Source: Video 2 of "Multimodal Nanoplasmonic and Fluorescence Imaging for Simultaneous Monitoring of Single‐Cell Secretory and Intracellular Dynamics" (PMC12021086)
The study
The authors combine a label-free gold nanohole sensor with fluorescence microscopy to follow what single living cells release and what happens inside them. Cells sit singly in open-top polymer microwells (150 µm diameter) on the sensor.

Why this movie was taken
It is the secretion channel of the first demonstration, using one B2A2 cell (rat hybridoma, IgM-producing) on a surface coated with anti-IgM antibody. This is a computed map, not a direct picture: colour shows the change in sensor pixel intensity since the first frame, attributed to IgM bound to the surface, combined from two LED wavelengths and corrected with an empty reference well. Brighter colour means a larger change (0 to 6000 arbitrary units in the paper's figure). The thin white line is the cell boundary from bright-field images; the area the cell has occupied so far is excluded from the signal. The dashed circle is not explained; it is probably the microwell edge. Single panel, 15 min per frame, 0 to 360 min; no scale bar.

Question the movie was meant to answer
How is secreted IgM distributed around a single cell over time?

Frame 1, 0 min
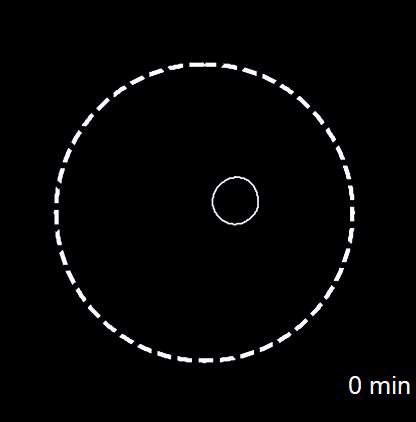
A single B2A2 hybridoma cell sits on a gold surface carrying anti-IgM antibody, and the experiment asks where the IgM it releases ends up. Hybridomas fuse an antibody-making B-lineage cell with a myeloma partner, so they divide indefinitely and secrete constitutively. IgM chains are made and assembled in the endoplasmic reticulum, usually into pentamers of about 900 kDa, then pass through the Golgi and leave by vesicle fusion without needing a trigger. Once outside, each molecule can diffuse away into the medium above the open well or be captured by the antibody below. Capture is tight, so the map should behave as a running total of local deposition, with competition between diffusion and binding setting how far the deposit extends from the cell.

At this moment the map is blank by definition, because every later frame is measured against this one; it does not show that the cell is silent, and IgM already bound would be subtracted. The cell's outline is smooth and nearly circular, as expected of a weakly adherent lymphoid cell that has not spread or polarised. It lies off-centre with bare capture surface on all sides. The companion bright-field video shows the well wall outside the dashed circle, so the circle is probably an analysis boundary; if the wall ring is the 150 µm well, the cell measures roughly 18 µm across.

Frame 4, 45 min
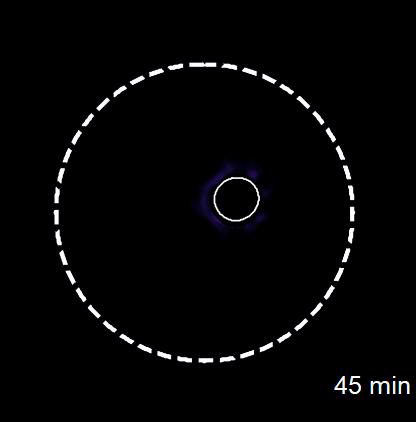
The cell is secreting, and the capture antibody is beginning to hold IgM close to it. Deposit is barely detectable by 15 min and strengthens through 45 min, consistent with continuous export from an already loaded secretory pathway, though it remains near the bottom of the scale. It lies mostly within about 6–8 µm of the cell, if the well wall seen in bright field is 150 µm across. IgM would diffuse that far in seconds, so slow diffusion cannot explain the tight halo. More likely, concentration falls steeply away from a small source, while capture and escape upward deplete it; thinner deposits farther out could be below detection.

The halo is a nearly continuous arc on the side facing the well centre and patchy opposite, although one of the patches is as strong as anything in the arc. Directional release is possible, but so are uneven coating, uneven cell-surface contact or residual optical effects at the cell edge. The cell stays round and nearly in place, showing no migratory polarity. The dark gap against its outline is probably excluded area, not IgM-free surface.

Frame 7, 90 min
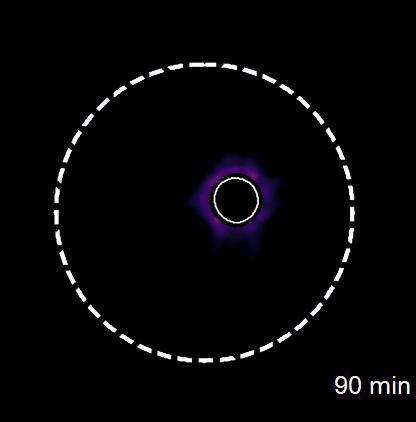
The cell keeps exporting IgM, and captured antibody now surrounds it on all sides. Deposit strengthens at each step, gaining about two and a half times as much beside the cell as in the first 45 min, although early binding below detection could exaggerate that rise. It fills the gaps on the side facing away from the well centre, so the early patchiness was probably partly weak signal near the detection limit, which weakens the case for strongly one-sided release. Some bias remains: one spot beside the cell has stayed among the strongest since 45 min, which could mark local release, closer membrane contact or denser capture antibody.

The halo now reaches about 8–12 µm from the cell, if the bright-field well wall is 150 µm across, and is strongest at the inner edge. That gradient fits a small source depleted by capture and escape. The widening need not be a travelling front, since thin outer deposits could simply have become detectable. Because the inner zone is still gaining, its binding sites are probably not saturated. Faint spurs recur at the same angles, suggesting coating or optical structure rather than cell protrusions, as the outline stays round and nearly stationary.

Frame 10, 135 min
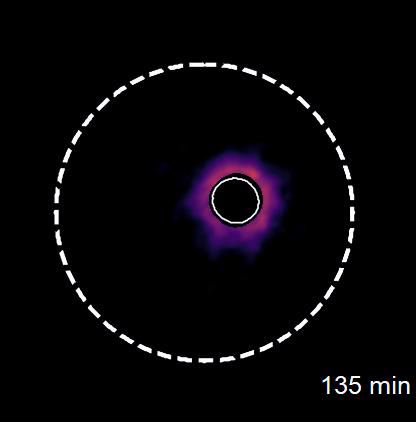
The cell is still exporting IgM, and the captured deposit is both deepening and widening. The inner rim climbs to a little over a third of the scale, with the long-lived spot near half, and the detectable edge moves out to about 12–16 µm from the cell if the bright-field well wall is 150 µm across. The profile is not simply scaling up: signal roughly doubles close to the cell but rises about fivefold 8 µm out. Loss of faint signal below a detection floor would exaggerate that contrast. Beyond this, IgM probably reaches farther as output rises or nearby sites begin to be occupied. The inner zone still gains most, so its capture sites do not appear saturated.

The largest gain comes in the last 15 min, especially along the flank facing away from the well centre, which had lagged and now matches or exceeds the opposite side. The early bias toward the well centre was therefore not a lasting secretory polarity. Local release or closer membrane contact could have shifted; a faster overall rate is possible, but faint specks far from the cell also appear, so a small baseline shift may contribute. The spot persists, and the cell remains round, without spreading or migrating.

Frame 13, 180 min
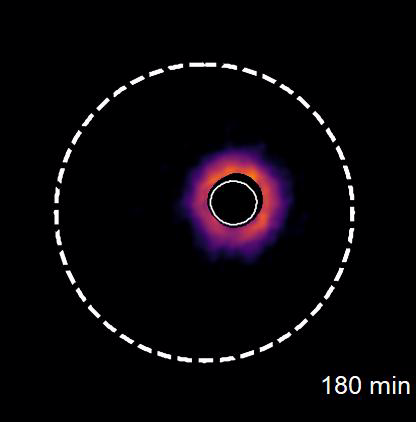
The cell keeps secreting without any visible slowdown. Captured IgM along the inner rim climbs to just over half of the scale, and to about two-thirds at the richest spot. The detectable edge moves out to about 14–18 µm from the cell, if the bright-field well wall is 150 µm across. The rim gains about as much as in the previous 45 min, while the zone 8–10 µm out gains more than before, so the gradient is becoming shallower as well as deeper. Continued gain at the rim gives no clear sign of saturated capture sites.

The cell has also shifted by 1–2 µm toward the well centre while staying round, so passive drift or rocking is as likely as crawling. The dark crescent left behind it supports the reading of that gap as excluded, previously occupied surface.

The deposit stays in place and is strongest on the side the cell is leaving, with the long-lived spot and a second one farther along that flank. Tight capture preserves this history, but the continued gain there suggests local release or denser coating as well. Exclusion of newly covered surface on the opposite side could exaggerate the asymmetry.

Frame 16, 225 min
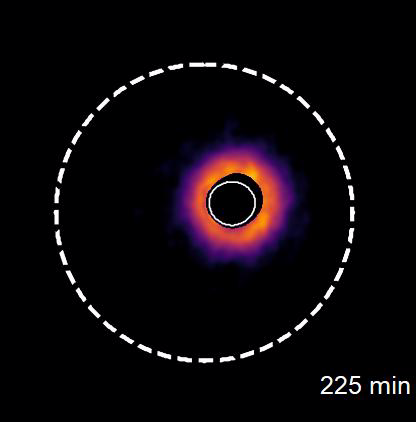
The cell keeps secreting, and captured IgM is evening out around it. The flank facing the well centre gains most, from a little under half to about three-fifths of the scale, while the already rich opposite flank gains less, reaching about four-fifths at its strongest spots. That weakens the case for lasting release toward the opposite flank. The cell's earlier shift, with a further drift of under 1 µm the same way, brought its source closer to the lagging side, though such a small move may not account for all the catch-up.

The zone of fastest gain no longer lies at the rim but about 6–7 µm out, if the bright-field well wall is 150 µm across. Total captured signal gains more than in any earlier interval, so this is unlikely to be a fall in export; sites closest to the cell may be starting to fill. They still gain, so saturation is unproven, and a flattening sensor response would look similar.

The two long-lived spots stay nearly fixed on the surface as the cell moves, which fits denser coating or retained deposit better than a release site carried by the cell.

The detectable edge now lies about 17–23 µm from the cell. Thin outer deposits crossing detection would help explain this, although a small baseline rise could add to it.

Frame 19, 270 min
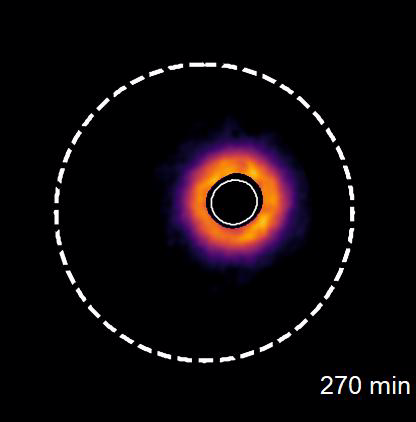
The cell keeps secreting, and new IgM is captured almost equally in all directions around it. Most of the inner band reaches about three-quarters of the scale and the richest spots rise only slightly further, but the rim now gains about half as much as the zone roughly 8 µm out, so the high-deposit band broadens outward. This flatter inner profile would fit capture sites filling near the cell while sites farther out still take up antibody. A nonlinear sensor response could look similar. Total signal gain is somewhat below the previous interval, so slower secretion cannot be excluded, although continued gain in the outer halo shows that export has not stopped.

The cell drifts back about 1 µm, away from the well centre, and stays round. This reversal favours passive rocking or weak attachment over directed crawling. The two long-lived spots remain nearly fixed, again pointing to local surface properties or retained deposit rather than a release site carried by the cell.

Faint deposit now extends roughly 20–24 µm from the cell, if the bright-field well wall is 150 µm across, probably as thin outer accumulation becomes detectable.

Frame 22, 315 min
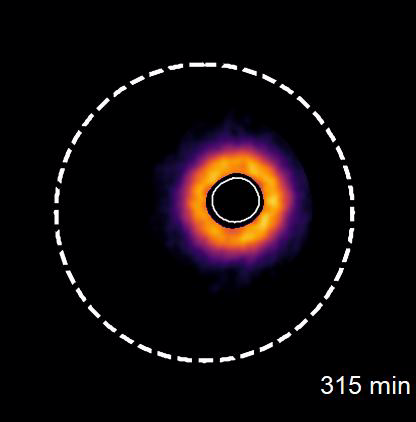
The inner capture zone is approaching a plateau while antibody still accumulates farther out, so the cell is probably still exporting IgM. Most of the inner band rises only slightly, to roughly three-quarters to four-fifths of the scale, while the zone about 8–11 µm out gains more than twice as much, if the bright-field well wall is 150 µm across. Filling of nearby capture sites would explain this, since slower secretion alone should also restrain the outer gain. A nonlinear sensor response remains possible. Most of the rise comes between 270 and 285 min, over near and far surface alike, and little follows, so a baseline step probably contributes and the last 30 min do not prove a pause in export.

The deposit no longer simply peaks at its inner edge, as it did at 90 min: its crest now lies a few micrometres out. Sensor compression, cell-edge optics or shielding by the cell could lower the innermost values.

Faint deposit reaches about 22–26 µm. Its abrupt, smooth limit on the flank away from the well centre is an arc concentric with the dashed circle, so it is a processing boundary and not an IgM front; an earlier version of this method restricted the map to a hand-selected region [PMC10365996]. The cell stays round and shifts about 1 µm that way, again consistent with passive rocking.

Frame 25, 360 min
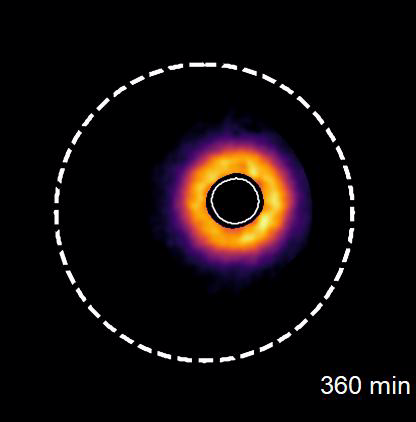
The cell is probably still exporting IgM after six hours, and the nearby capture surface is not full. Most of the inner band edges up to just over four-fifths of the scale, and the richest spots, on the flank away from the well centre, come close to the top of it. The zone about 9–11 µm out gains more than twice as much as the rim, if the bright-field well wall is 150 µm across, so new IgM is being held mainly outside the richest band. All of the inner gain comes by 345 min. The last 15 min add almost nothing there and the faint outskirts dip slightly, which is more likely baseline fluctuation than a sudden stop in secretion.

The spots gain at least as much as their surroundings and stay nearly fixed on the surface, which fits patches with more capture capacity, though local release or closer membrane contact remains possible.

The crest still lies a few micrometres from the cell. Outer deposit thickens but hardly extends, and the smooth limit on that flank stays put as signal behind it strengthens, as a processing boundary would.

The cell stays round and within its previously occupied area. Overall, captured IgM forms a nearly radial deposit that falls steeply outward, with modest local bias and no clear lasting secretory polarity.

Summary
One hybridoma cell secretes IgM, and anti-IgM on the gold surface captures part of it, leaving a cumulative record around the cell. By definition the map is blank at 0 min. Deposit is barely detectable by 15 min and patchy at 45 min, then surrounds the cell by 90 min. The inner band climbs to just over half of the scale by 180 min and evens out around the cell by 225–270 min. Later gains near the cell are smaller while deposit farther out thickens. Total captured signal keeps rising at a broadly similar pace from about 135 to 345 min, apart from shared steps that look like baseline shifts, so export probably continues, with nearby sites perhaps partly filling. The cell stays round and shifts back and forth by only 1–2 µm, which fits passive rocking. IgM diffuses tens of micrometres within seconds to minutes, so a halo that persists for hours probably reflects a concentration gradient around a small source, shaped by capture and escape into the medium. Its slow widening probably reflects outer deposit becoming detectable and inner sites filling, not the speed of diffusion.

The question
Bound IgM forms a nearly radial halo that decreases outward. It is uneven at 45 min, closed by 90 min, and close to circular at 270 and 360 min. In earlier work, some IgG hybridoma cells likewise went from a C-shaped to a closed deposit [PMC10365996]. If the well wall seen in the companion bright-field video is 150 µm across, the signal falls to half its crest about 13 µm from the cell at 360 min, with faint deposit to about 22–26 µm; on the flank away from the well centre it is cut by a processing boundary. Local bias is modest, with no lasting secretory polarity. A companion fluorescence video shows an outlined body, probably the nucleus, swinging around inside the cell between 135 and 360 min, with two other signals moving on the opposite side. The cell therefore probably turns in place, which would blur any fixed release site, and the side gaining most IgM does not consistently follow it. The movie answers clearly for accumulated signal around this cell, but only partly for secretion itself: it cannot show dissolved IgM, IgM under the cell, or release direction at each moment. It also has no in-movie test that the signal is IgM, and includes one cell.

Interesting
1. Rich spots beside the cell stay nearly fixed on the surface as the cell shifts: one from 45 to 360 min, a second clearly from about 150 min. Denser capture antibody is likely, with moderate confidence; local release remains possible. Mapping capture capacity afterwards with uniform IgM would separate them.

2. The zone of fastest gain moves outward, from the cell's rim (to about 135 min) to 6–7 µm (180–225 min) and about 9–11 µm (315–360 min), and the crest follows by a few micrometres, while total gain does not collapse. Sites may be filling from the cell outward; sensor compression could mimic this, and shielding or edge optics could lower the rim. Confidence is high in the pattern and low in the cause. Varying antibody density and calibrating the sensor with known IgM would test this.

3. Inner deposit grows slowly at first, then faster between about 90 and 225 min. Secretion might be recovering after handling, but a detection floor could explain it: an earlier version of this method subtracts the reference-well mean plus three standard deviations [PMC10365996]. Confidence is low. Repeating with more cells, a longer settling period, and brefeldin A to block export would help, alongside non-secreting cells to check the baseline.

